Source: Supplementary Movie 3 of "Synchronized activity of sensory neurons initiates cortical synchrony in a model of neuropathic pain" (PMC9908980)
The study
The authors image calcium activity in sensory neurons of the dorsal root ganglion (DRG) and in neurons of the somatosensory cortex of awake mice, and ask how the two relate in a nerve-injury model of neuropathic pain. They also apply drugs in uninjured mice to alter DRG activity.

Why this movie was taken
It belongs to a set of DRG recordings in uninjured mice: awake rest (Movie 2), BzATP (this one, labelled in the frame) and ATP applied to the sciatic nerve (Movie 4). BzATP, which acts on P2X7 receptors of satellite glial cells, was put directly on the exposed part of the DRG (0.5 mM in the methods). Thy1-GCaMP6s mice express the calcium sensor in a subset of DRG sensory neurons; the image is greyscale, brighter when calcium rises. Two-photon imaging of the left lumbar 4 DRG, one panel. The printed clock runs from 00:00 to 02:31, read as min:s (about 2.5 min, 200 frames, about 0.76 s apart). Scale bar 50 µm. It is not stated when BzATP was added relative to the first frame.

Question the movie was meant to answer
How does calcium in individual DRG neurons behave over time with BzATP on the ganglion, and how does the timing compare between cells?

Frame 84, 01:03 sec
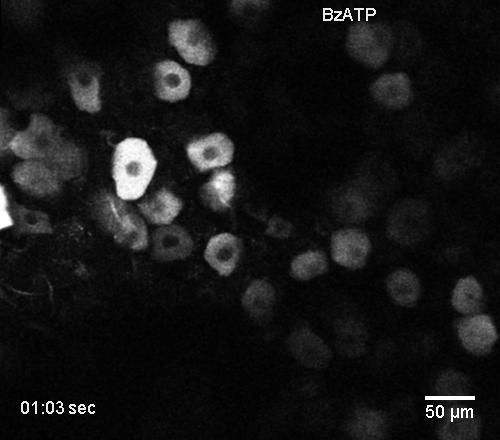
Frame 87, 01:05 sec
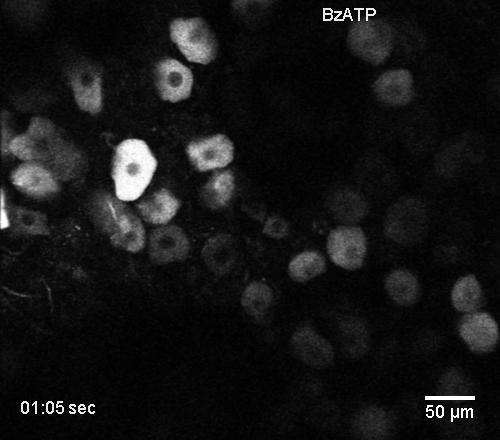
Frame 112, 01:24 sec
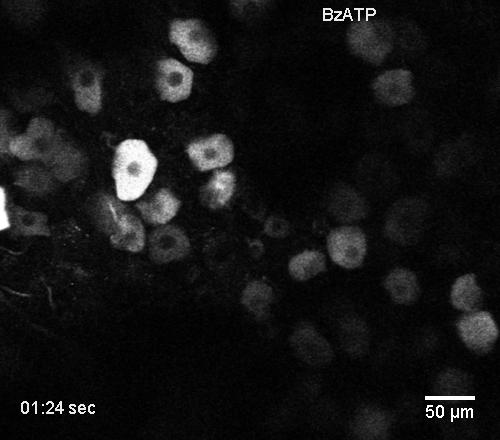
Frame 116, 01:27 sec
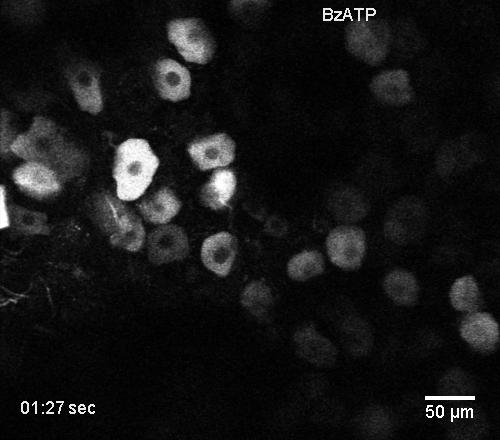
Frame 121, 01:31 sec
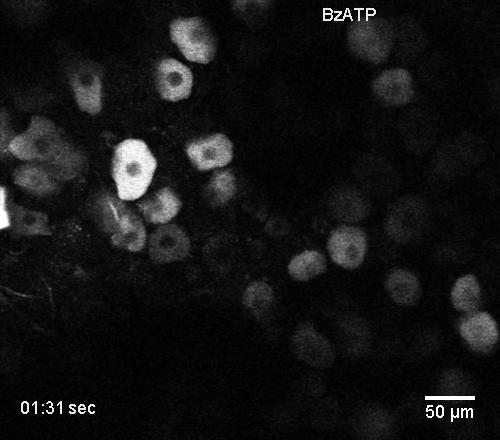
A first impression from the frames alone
Two distant, otherwise dark neurons repeatedly jump in calcium within one frame, while most neurons between them do not. The frames show joint jumps at 1:03, 1:15, 1:27 and 1:38, with a weaker shared event at about 17 s. The steady neurons between them argue against a spreading glial or purinergic wave. DRG somata make almost no synapses with each other, so the simplest inference is two afferents sharing a peripheral drive such as limb movement or muscle contraction. A shared spinal drive back along the axons (dorsal root reflex) or a long glial or axonal link is less likely but possible. Outlines shift at 1:03, 1:27 and 1:38. The jump at 1:15 comes without a reported shift, so it is the most informative. These cells are silent in the rest movie, where the mouse is also stiller.

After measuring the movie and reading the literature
Two distant sensory neurons sometimes fire together
In one recording with a glia-activating drug on the ganglion, two sensory neurons 200 µm apart lit up together six times while the cells between them stayed steady, but each also lit up alone, so they are not rigidly linked, and the cause of the joint firing is untested.

The cause of this finding could not be tested: there is no limb EMG, video, nerve block, P2X7 antagonist or second animal. What follows is one pair in one movie.

Ganglion cell bodies make almost no synapses with each other, and this movie is offered as an example of asynchronous firing under BzATP. Within it, two otherwise dim neurons about 200 µm apart rise in the same 0.76 s frame at 17 s, 48 s, 1:03, 1:15, 1:27 and 1:38. That is 6 of 13 onsets of one cell and 6 of about 10-11 of the other. The event at 48 s is weak. Five steady neurons, four of them between the pair, change by less than 2% on average. Circular shifts rarely match the coincidence, even within the active period (p=0.013 or better), but the pair was chosen by eye and both cells burst about every 12 s, so chance overlap stays possible.

The pair is neither exclusive nor fixed. A third neuron joins most events but falls at 1:15. Each cell also fires alone, and after 1:45 one keeps bursting while the other is silent. The pairing repeats in 0 of 2 same-field movies: both cells are silent at rest, and with ATP on the nerve one joins the shared bursts while the other never responds. This argues against permanent coupling.

The first reader proposed movement as the shared drive. Joint events do fall on frames with more displacement than average (p=0.01), including 1:15, which was claimed to be still. Against it, the 17 s event has ordinary displacement, removing displacement hardly changes the correlation (0.58 to 0.56), and the biggest movements bring no response from the ring cell. The rest movie is also stiller, so it cannot separate drug from stillness. An intermittent shared input linked to movement is my leading reading, at about 45%. Spinal back-firing and local glial release are not excluded.

The paper does not comment on the pair, but Figure 6b very probably plots both cells. Five event times on its top trace fit the ring cell to 1.4 pixels, with the same order of heights. It shows one probable extra joint event before the movie, and solo events of the other cell before and after it. The traces are thus in print, unremarked, within a conclusion of no synchrony.

The nearest paper opened describes joint firing of adjacent cells after nerve injury and none in uninjured animals. A scattered pair in one uninjured mouse is a modest new case of a known kind.

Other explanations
1. Chance overlap of two cells bursting in the same active window, about 20%. For: pair picked by eye, both bursting at about 12 s spacing in frames 84-131 (12.1, 12.1, 11.4 s), so events are not independent; 1 of the shifts equals the observed count in frames 60-136. Against: the other window tests and a probable extra joint event in Figure 6b.
2. Local purinergic or glial drive on selected cells, about 15%. For: BzATP acts on satellite glia, and a third cell partly joins. Against: no change in five steady neurons, no fixed order at 0.76 s per frame. Glia are invisible here, so this is not excluded.
3. Dorsal root reflex or other shared spinal drive, about 10%. Nothing here separates it from peripheral drive.
4. Fixed electrical or axonal coupling, about 3%. Against: solo firing of each cell; cluster clips at 159 with ring flat (15.1); cluster fires three times under nerve ATP without ring.
5. Motion or focus artefact, about 2%. Against: roughly 5-7-fold rises with multi-frame decay in registered traces while steady cells change by less than 2%.
Unassigned, about 5%.

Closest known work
Nearest opened: PMC12140901 (passages): clustered firing of spatially grouped ganglion neurons after nerve injury, triggered by vessel movement through Piezo2, never observed in uninjured sham mice. Same: joint firing linked to tissue movement. Differs: adjacent cells, injury, no BzATP. Left as new: one scattered pair, uninjured, with the cells between them steady.
PMC9908980 (source, opened): very probably plots the two traces in Fig 6b; concludes no synchrony with BzATP and does not single out the pair.
PMC9330736 (passages): ganglionic BzATP activates satellite glia and neurons and sensitises neurons to brush and heat. Same drug effect; anaesthetised mice, 10 s per frame, no pairwise timing in the passages read.
PMC6625980 (passages): awake ganglion imaging; about 14% of neurons spontaneously active at rest, activity tracks flinching after formalin. No distant pair in the passages read.
PMC10942541 (abstract in search only): awake meningeal afferents and locomotion-related tissue deformation.
PMC9539274 (abstract in search only): dorsal horn synchrony and dorsal root reflexes in slices.
PMC8776619 (synchronised cluster firing, 2022) could not be opened. The 2016 coupled-activation paper was not found by search and is known only from a reference list. Either could narrow what is new.

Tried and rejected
Motion or focus as the full source of the jumps: rejected. A fixed spreading order: the lead reverses between 84 and 131, though 0.76 s frames cannot exclude a fast wave. Fixed coupling: rejected by solo events and Movie 4. The 1:15 event as movement-free: rejected. Exclusive pair: rejected. NMF did not split the third soma into two cells.
Other correlations, uncorrected for 28 tests: cluster with 'steadyA' r=0.30, although its mean change at joint events is -0.6%; cluster with 'lo2' r=0.23 (p=0.016); ring with 'small' r=0.17 (p=0.037). The first shows that this test can flag a cell with no visible response.
The first registration found no frame displaced by more than 2 px in the left and top region; the movement result rests on the later band measure.
Positive control: the same test on Movie 4 recovers the visible synchrony (r 0.26-0.54, p<=0.005); the independent small cell s2 gives none (r=-0.04).

